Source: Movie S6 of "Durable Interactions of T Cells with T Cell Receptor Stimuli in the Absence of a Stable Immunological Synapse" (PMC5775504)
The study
The authors film freshly isolated human and mouse T cells on stimulatory surfaces, either continuous or limited to small printed spots of anti-CD3 antibody, and measure how the cells move and how long they stay in contact.

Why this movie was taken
Most of the work uses flat glass; here the stimulus is carried by real antigen-presenting cells in 3D. Human naive CD8 T cells (green) are with mature monocyte-derived dendritic cells (magenta) loaded with the anti-CD3 antibody Okt3 through their Fc receptors, embedded in a collagen matrix containing the chemokine CCL19. The colours identify cell type; the dyes are not stated in the text available. Single-panel 3D rendering in a box with axes in µm. Scale bar 30 µm. The printed clock runs from 0:00:00 to 1:21:00 over 75 frames, about 1.1 min apart if evenly spaced.

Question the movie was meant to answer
How do naive CD8 T cells behave around Okt3-loaded dendritic cells in 3D over time, in shape, movement and contact?

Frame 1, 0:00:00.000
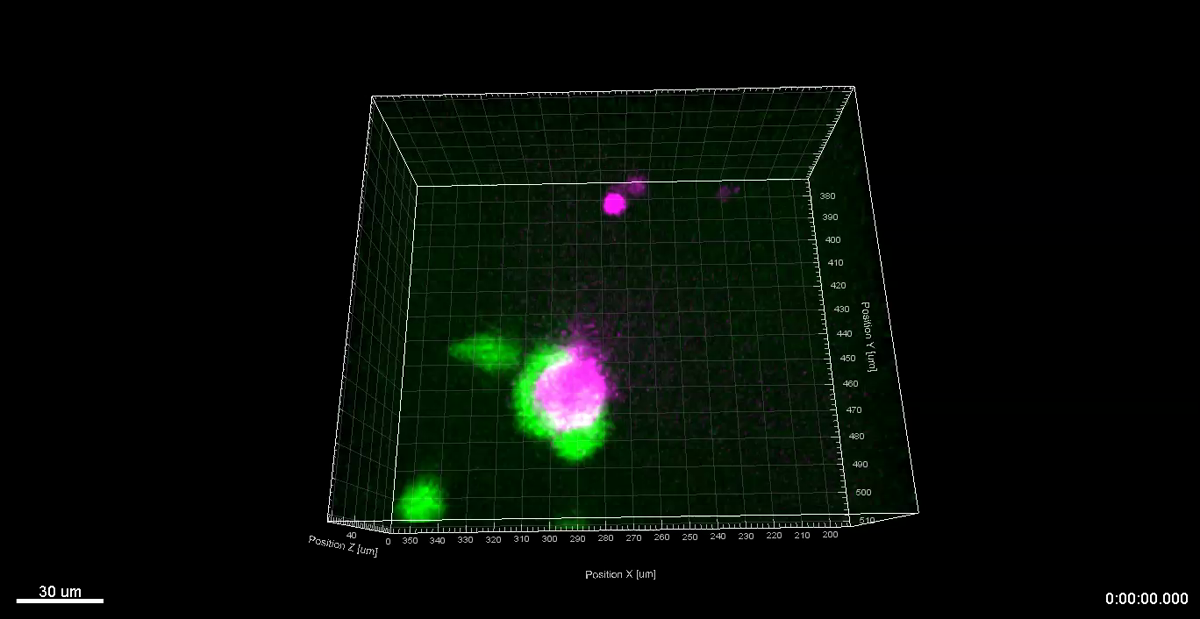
Naive CD8 T cells are meeting a mature dendritic cell in a collagen gel. In lymph nodes, such T cells crawl in an amoeboid way, guided and stimulated by CCL19 acting on CCR7, and scan dendritic cells with their T cell receptors. Here Okt3, held on the dendritic cell's Fc receptors, engages CD3 directly, so any T cell can be triggered whatever its antigen specificity. A triggered T cell may stop and form a stable, symmetric synapse, or keep moving while attached and signal through a motile contact, a kinapse. The movie tests which behaviour prevails on a cell surface in 3D, with chemokine present.

Contact already exists at clock zero, so its starting time is unknown. T cell material cups one flank of the large dendritic cell and bulges from an adjoining side. The extent, about 40 µm, suggests at least two naive T cells rather than one, though their borders are not resolved. Overlapping signal fits close apposition, but projection through depth could contribute. A nearby T cell is elongated, as crawling cells often are, and almost reaches the cluster; another, more compact, lies farther away. One still frame cannot show whether any is moving or signalling.

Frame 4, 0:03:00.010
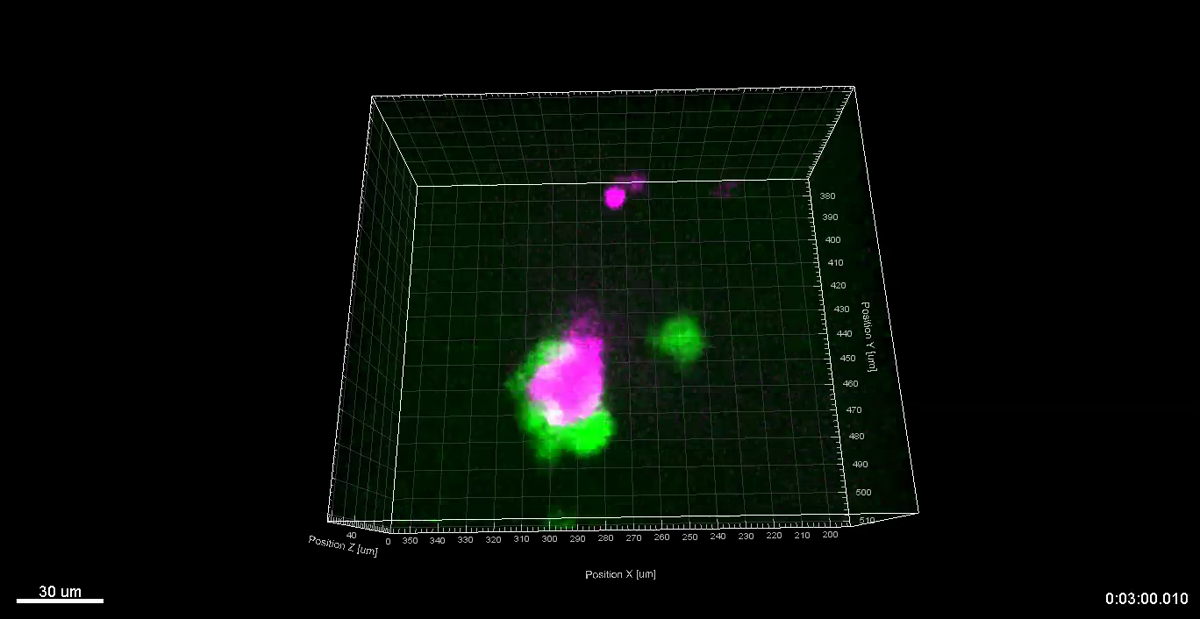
Two behaviours now separate: the T cells on the dendritic cell stay attached while constantly reshaping, and unattached ones keep crawling. Over three minutes, the T cell coat persists along the same flank and side, but its lobes spread and regroup each minute, ending as two bulges beneath the dendritic cell. Actin-driven protrusion probably continues during Okt3 engagement, which would suit a kinapse. A stable synapse with restless outer membrane remains possible, as individual borders are still unresolved.

The elongated neighbour is gone from its place within a minute. A faint T cell then appears beside the dendritic cell's far end and moves away, covering roughly 10–15 µm in the last minute, typical of naive T cells with CCL19. It may be the same cell slipping past without being captured, though that requires a fast first step, so a newcomer from depth is possible. The compact T cell leaves through the volume's edge.

The dendritic cell stays put but tapers at its uncoated end, probably reshaping its own cortex.

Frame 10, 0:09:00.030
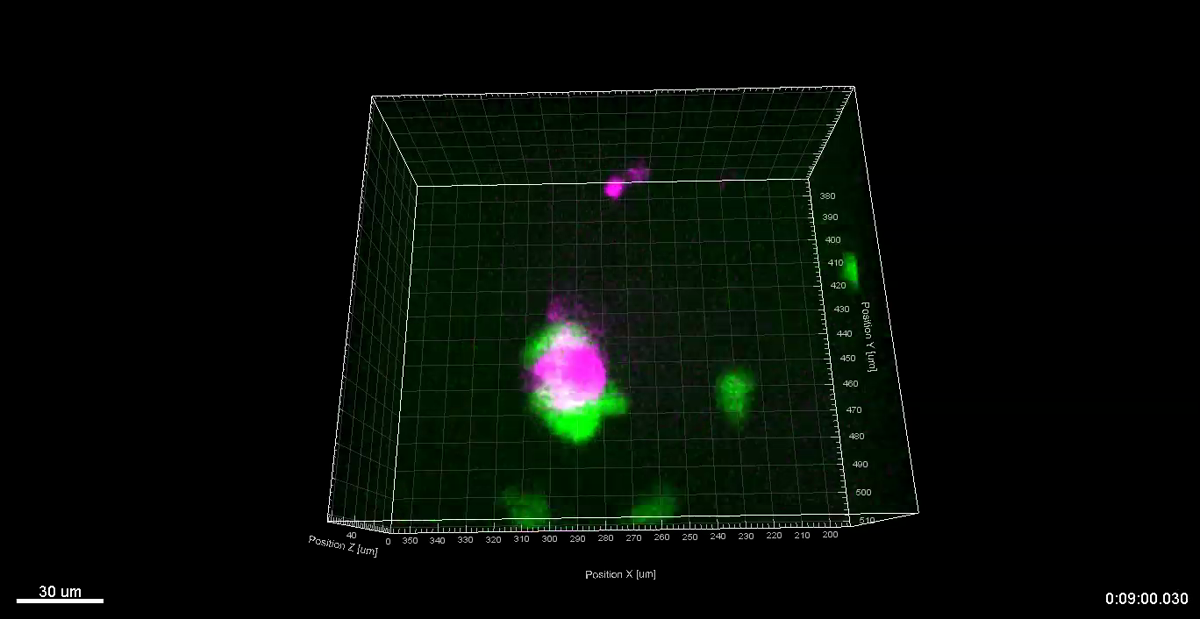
The attached T cells are holding on and, for a few minutes, settling down. At 4 min one sends a lobe partway up the dendritic cell's bare side, as a cell crawling over the Okt3-bearing surface might, but it is gone a minute later. From 6 to 8 min the T cell material keeps nearly the same form, a thin cap around the flank and one rounded bulge below, before a new side lobe appears at 9 min. Reshaping is therefore intermittent, more than the earlier "constantly" implied; TCR triggering may be partly restraining motility, though no signalling is reported here. The dendritic cell loses its taper and rounds up by 6 min, probably by cortical contraction, then puts out a fine process at 8–9 min, so it too stays active.

Free T cells keep migrating. The one nearby stretches out with a thin trailing or leading end, meets a second T cell by about 7 min, and they separate within a minute, so this T–T encounter causes no arrest. Steps reach roughly 20 µm per minute, if identities are right. No free cell visibly joins the cluster.

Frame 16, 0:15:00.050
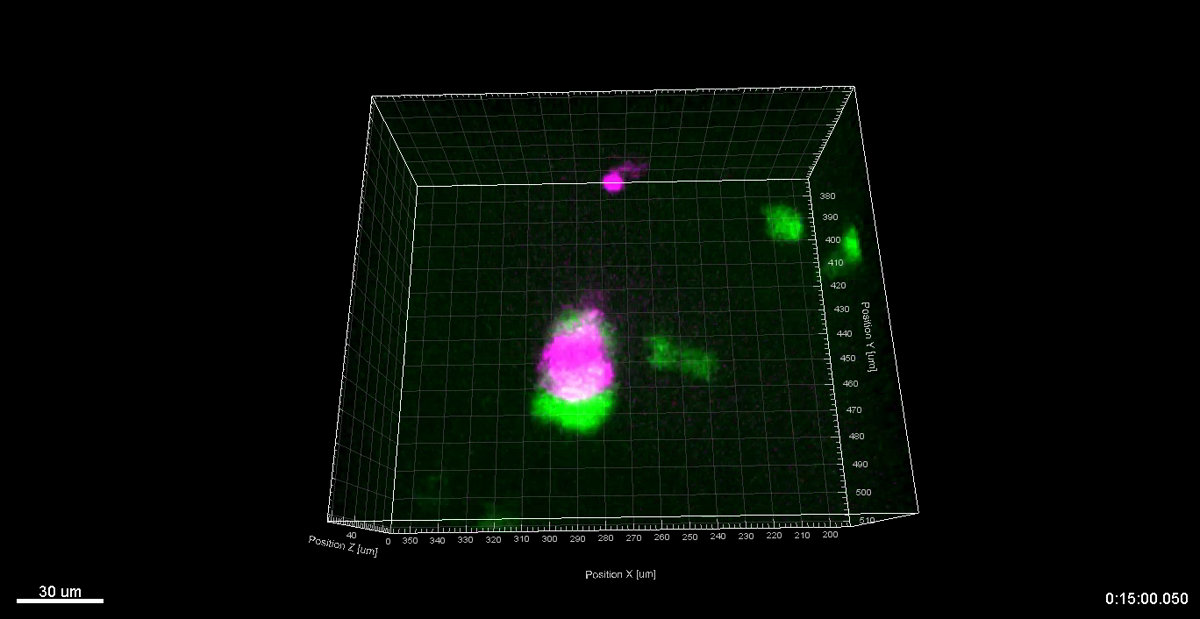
The attached T cells resume reshaping without letting go, so the earlier settling was only a pause. The side lobe retracts by 10 min, leaving T cell material mainly at opposite poles of the dendritic cell, which strengthens the case for at least two T cells. A bulge then appears on one flank at 12 min and flattens by 13 min, while the lower mass goes from two-lobed to elongated to a broad cup. Contact has now lasted at least 15 min, longer than the few minutes typical of antigen-free scanning in lymph nodes (PMC3499258). Okt3–CD3 engagement probably holds these cells while their actin keeps pushing, which suits a kinapse; whether each cell actually slides is unresolved.

Free T cells meet again at 10–11 min and disperse, alternating between stretched and compact shapes, as in amoeboid crawling. One lingers, then elongates and covers roughly 20 µm in the last minute, stopping about 10 µm short of the cluster. CCL19 could be sustaining this motility, but the approach may be chance.

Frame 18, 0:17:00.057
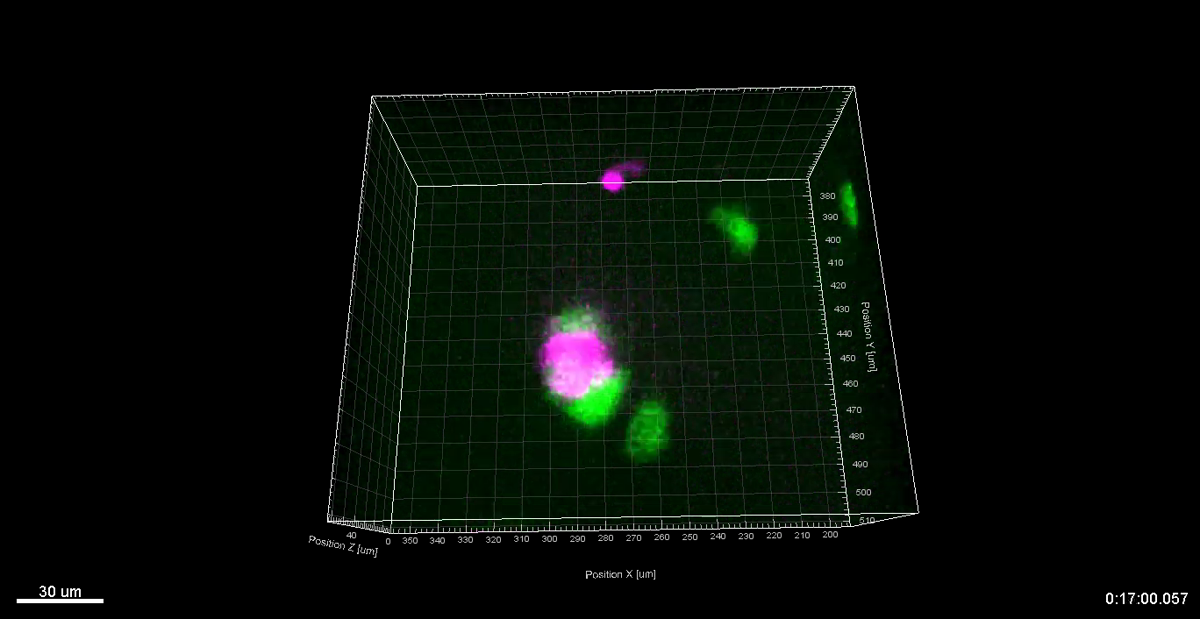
The T cell material under the dendritic cell now shifts sideways while staying attached, the clearest sign so far of a motile contact. At 15 min it forms a broad cup. By 16 min its bulk lies toward one flank with a thinner extension behind, and by 17 min that extension is gone and a compact mass sits on the flank, its centre displaced by roughly 5–10 µm. A T cell crawling over Okt3 while CD3 stays engaged, as in a kinapse, would look like this, though one lobe retracting as another swells remains possible. The cap at the opposite pole holds its place, so the two T cell masses behave differently. The dendritic cell withdraws its tapered tip and rounds up again.

The approaching free T cell contracts, comes within about 5 µm of the cluster, then moves roughly 20 µm along it in the last minute without visibly joining. Proximity alone therefore does not capture it; it probably lacked enough Okt3 contact. Another T cell keeps migrating inward from the edge.

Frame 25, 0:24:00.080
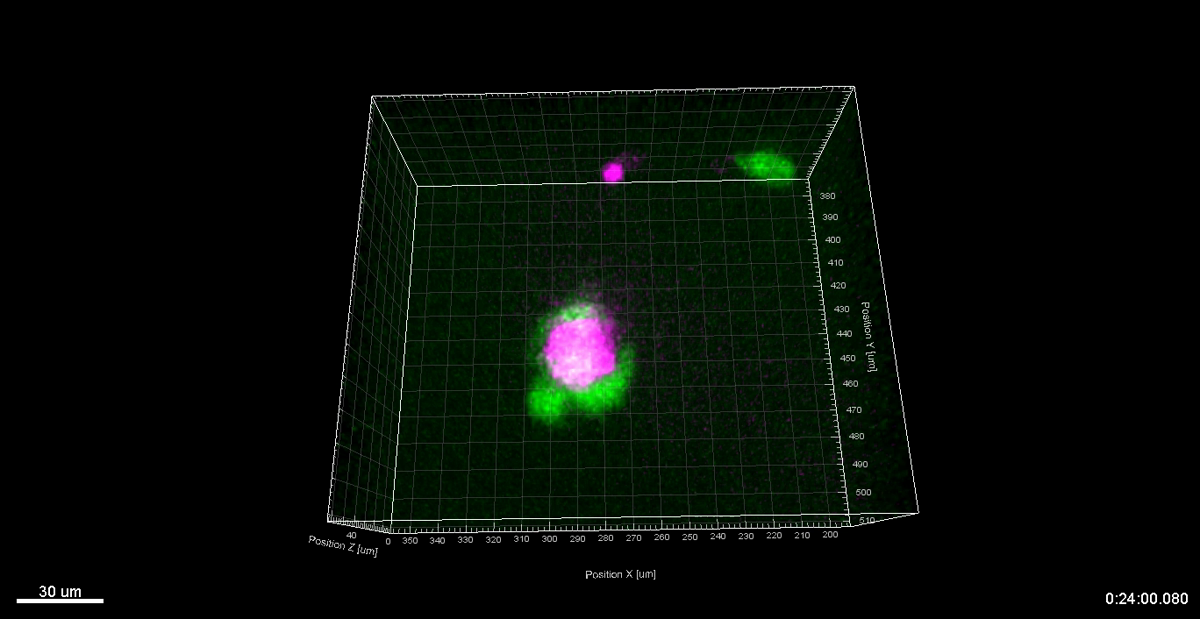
The dendritic cell probably captures another T cell, while those already attached keep reshaping. The free T cell that passed the cluster first moves away, then puts out two protrusions at 20 min, as if changing direction, and by 21 min lies directly beneath the cluster, about 3 µm off. At 22 min it is gone from there, and a similarly dim T cell lies against the underside, elongated at 22–23 min and compact at 24 min. Each step is at most about 20 µm, so this is probably one cell that turned back, and its earlier pass did not rule out later capture. Okt3–CD3 binding would explain its stopping, but a lobe from an attached cell, or a cell arriving from depth, remains possible.

The sideways shift of the lower T cell mass half reverses by 18 min and returns by 21 min, so it wanders back and forth rather than crawling steadily one way. T cell material spreads up that flank by 23–24 min, while the opposite cap persists. Attachment now exceeds 24 min.

Another free T cell nears the dendritic cell and fades from view by 20 min, probably in depth. A T cell near the volume's far edge stretches thin, then compacts, so motility persists away from Okt3.

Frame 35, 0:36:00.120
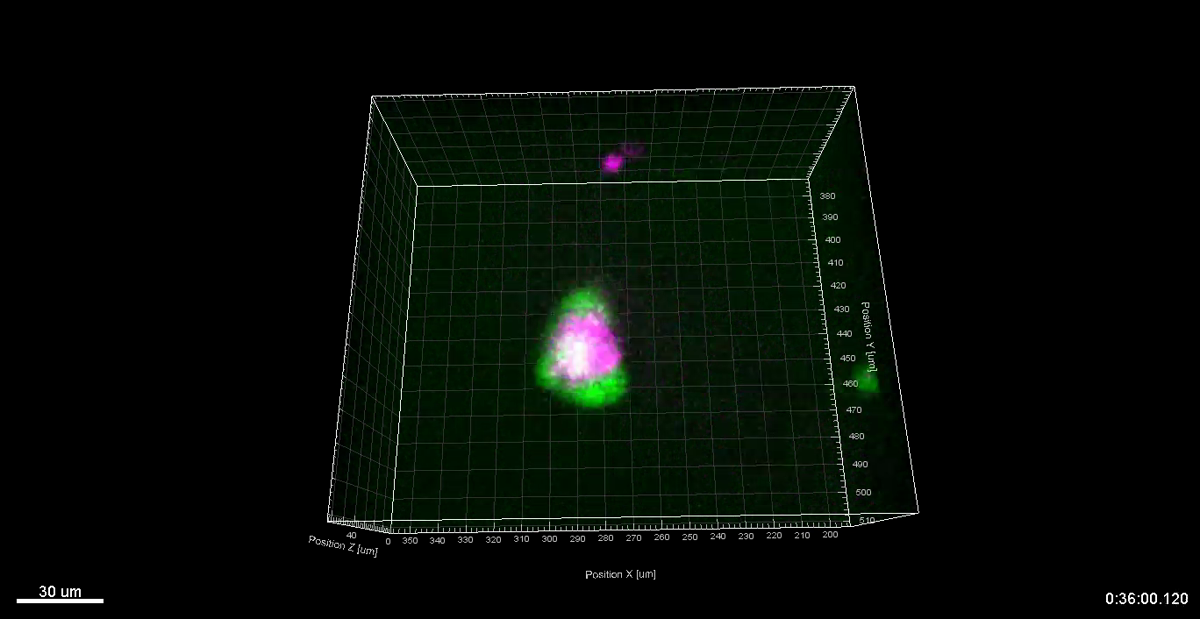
The attached T cells slide around the dendritic cell without visibly letting go, strengthening the case for a motile, kinapse-like contact. T cell material spreads along one flank by 26–27 min, gathers higher up by 31 min and caps the tapered end by 34 min, a shift of roughly 15 µm in one direction. The opposite mass moves from the underside onto the other flank, then is back beneath by 36 min. The cap noted earlier as stationary is therefore mobile too. T cell signal also builds up over the middle of the dendritic cell from about 28 min and is strongest there at 34–36 min, so part of a T cell now lies on its near or far face. Okt3–CD3 bonds probably turn over as actin carries each cell along; lobes swelling and retracting could contribute, and no frame covers the interval from 31 to 34 min. Attachment now exceeds 36 min.

The probable new recruit blends into the lower coat between 26 and 28 min and cannot be told apart by 31–34 min. It may have spread, moved onto that face or left, so lasting capture is unproven.

The dendritic cell becomes wedge-shaped, perhaps by its own contraction or by T cell pulling. Free T cells keep crawling; none visibly joins.

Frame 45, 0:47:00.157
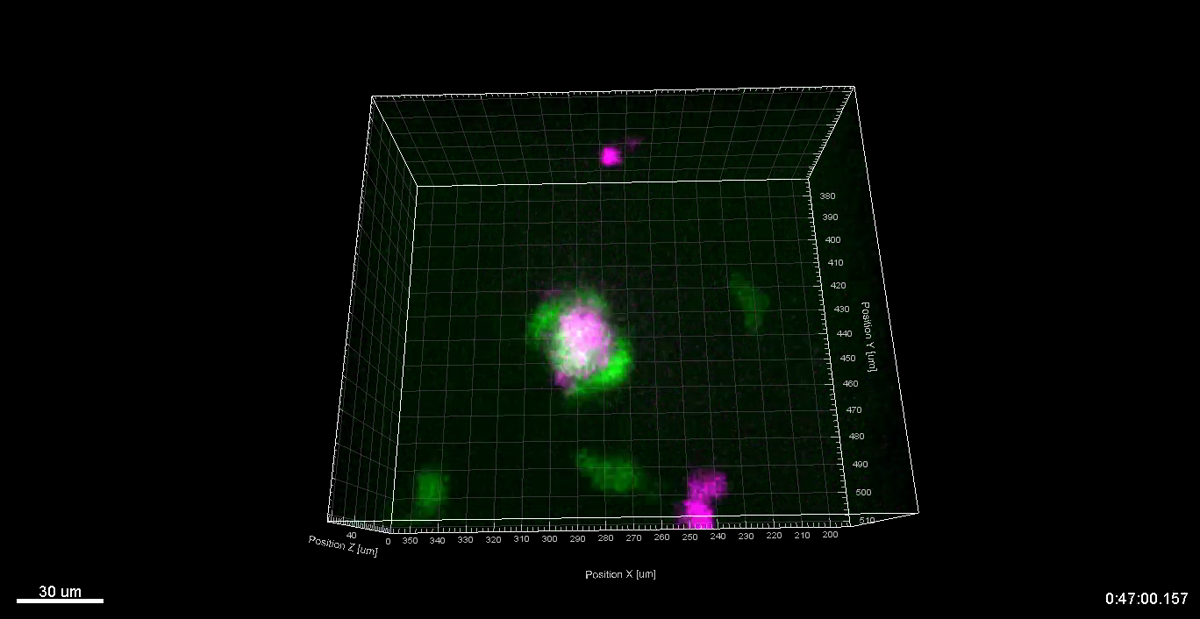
The attached T cells keep moving over the dendritic cell without coming off, now for at least 47 min, but they wander rather than travel around it. The T cell material capping the tip spreads down one flank by 39 min, and at 40 min nearly all the visible T cell material lies on that flank, leaving the opposite side bare. A minute later part of it is back beneath. The flank coat persists through about 44 min, then draws up into a rounded bulge on the upper flank by 47 min, while the lower mass moves up the opposite flank. The one-way shift noted at 36 min is therefore not sustained. Okt3–CD3 binding probably keeps the cells tethered while their actin changes polarity, as in a confined kinapse; the near-complete move to one side would also fit rotation of the whole cluster, and nothing new is recorded between 44 and 47 min.

The dendritic cell also stays active: at 41 min it extends a process of roughly 10 µm, withdrawn by 43 min, and its wedge rounds up.

Free T cells are scarce until three appear at 44 min; the nearest does not visibly join. By 47 min more dendritic cell material enters at the volume's edge, with no T cell visibly attached, so capture there is untested.

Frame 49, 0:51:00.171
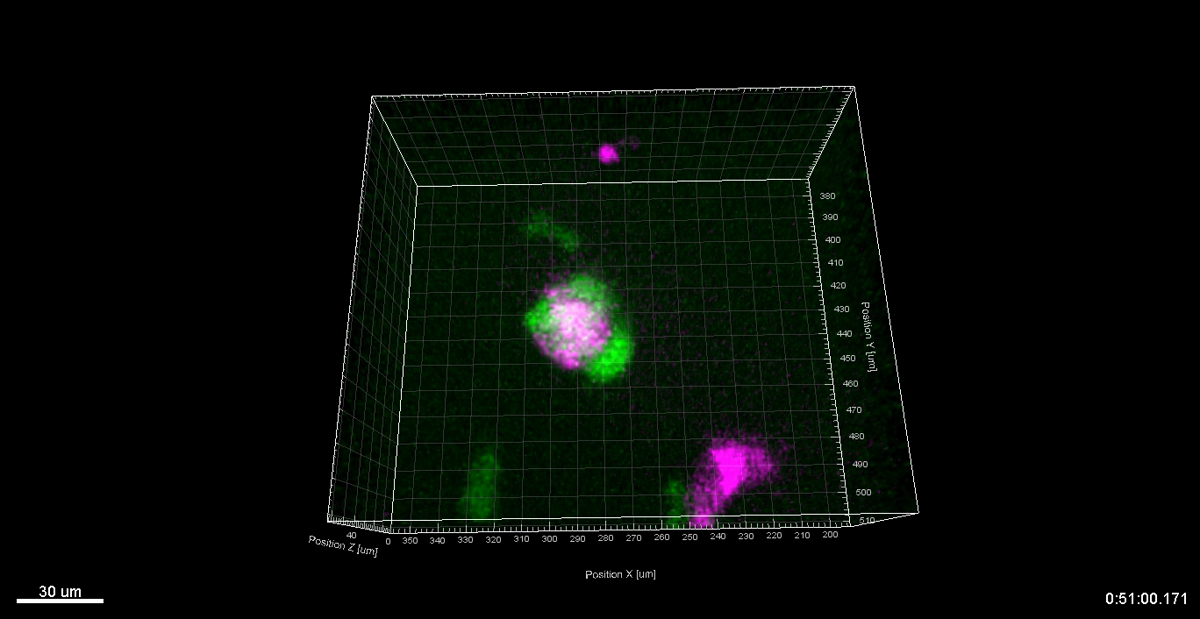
The attached T cells have now held on for at least 51 min, and they do not all move alike. One compact mass stays on the same lower flank throughout, while the remaining T cell material shifts around it: it gathers toward the top by 48 min, bulges low on the opposite flank at 49 min, then retracts so that the underside is bare by 51 min. One cell may be more firmly arrested while another keeps a kinapse-like contact, but borders remain unresolved.

The second dendritic cell moves inward, sending out a long process by 49–50 min before its bulk broadens at the front, leaving a narrow rear. Mature dendritic cells also use CCR7, so CCL19 may contribute to this motility.

A free T cell comes within about 5 µm of it at 48 min, then turns away; another probably arcs past the original cluster, about 10 µm off, at roughly 15–30 µm per minute. Neither visibly attaches. A dim T cell beside the second dendritic cell's rear at 51 min may be touching it.

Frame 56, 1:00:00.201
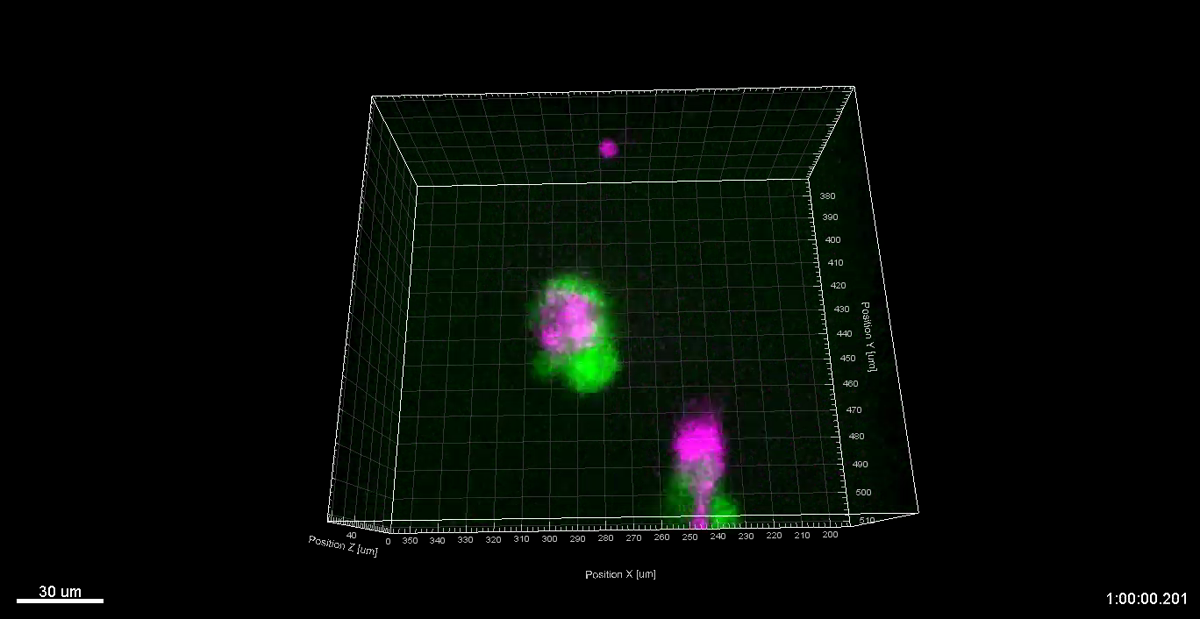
The second dendritic cell has now probably captured T cells too, so prolonged attachment is not peculiar to the first cluster. T cell material lies at the tip of its rear at 52–54 min. The dendritic cell then draws back about 10 µm by 57 min, so that its rear overlaps the T cells, which flank it on both sides through 60 min. When the dendritic cell advances about 6 µm in the last minute, the T cell material extends inward with it. Okt3–CD3 tethers could let the dendritic cell tow T cells, though T cells crawling alongside would look similar. Two lobes suggest two cells, but the volume's edge cuts them off.

On the first dendritic cell, contact has lasted at least an hour. The compact T cell mass keeps largely to its lower flank, broadening beneath at 52–53 min and swinging partly underneath by 60 min. It is therefore confined rather than firmly arrested, while the upper cap keeps reshaping.

A free T cell crawls about 20 µm per minute to touch or nearly touch this cluster at 53 min, then rounds up against its underside at 54 min, as a cell being captured might. It is not distinguishable there in the next frame, at 57 min. It may have merged or left; a T cell at the near edge then could be this one or another that passed by.

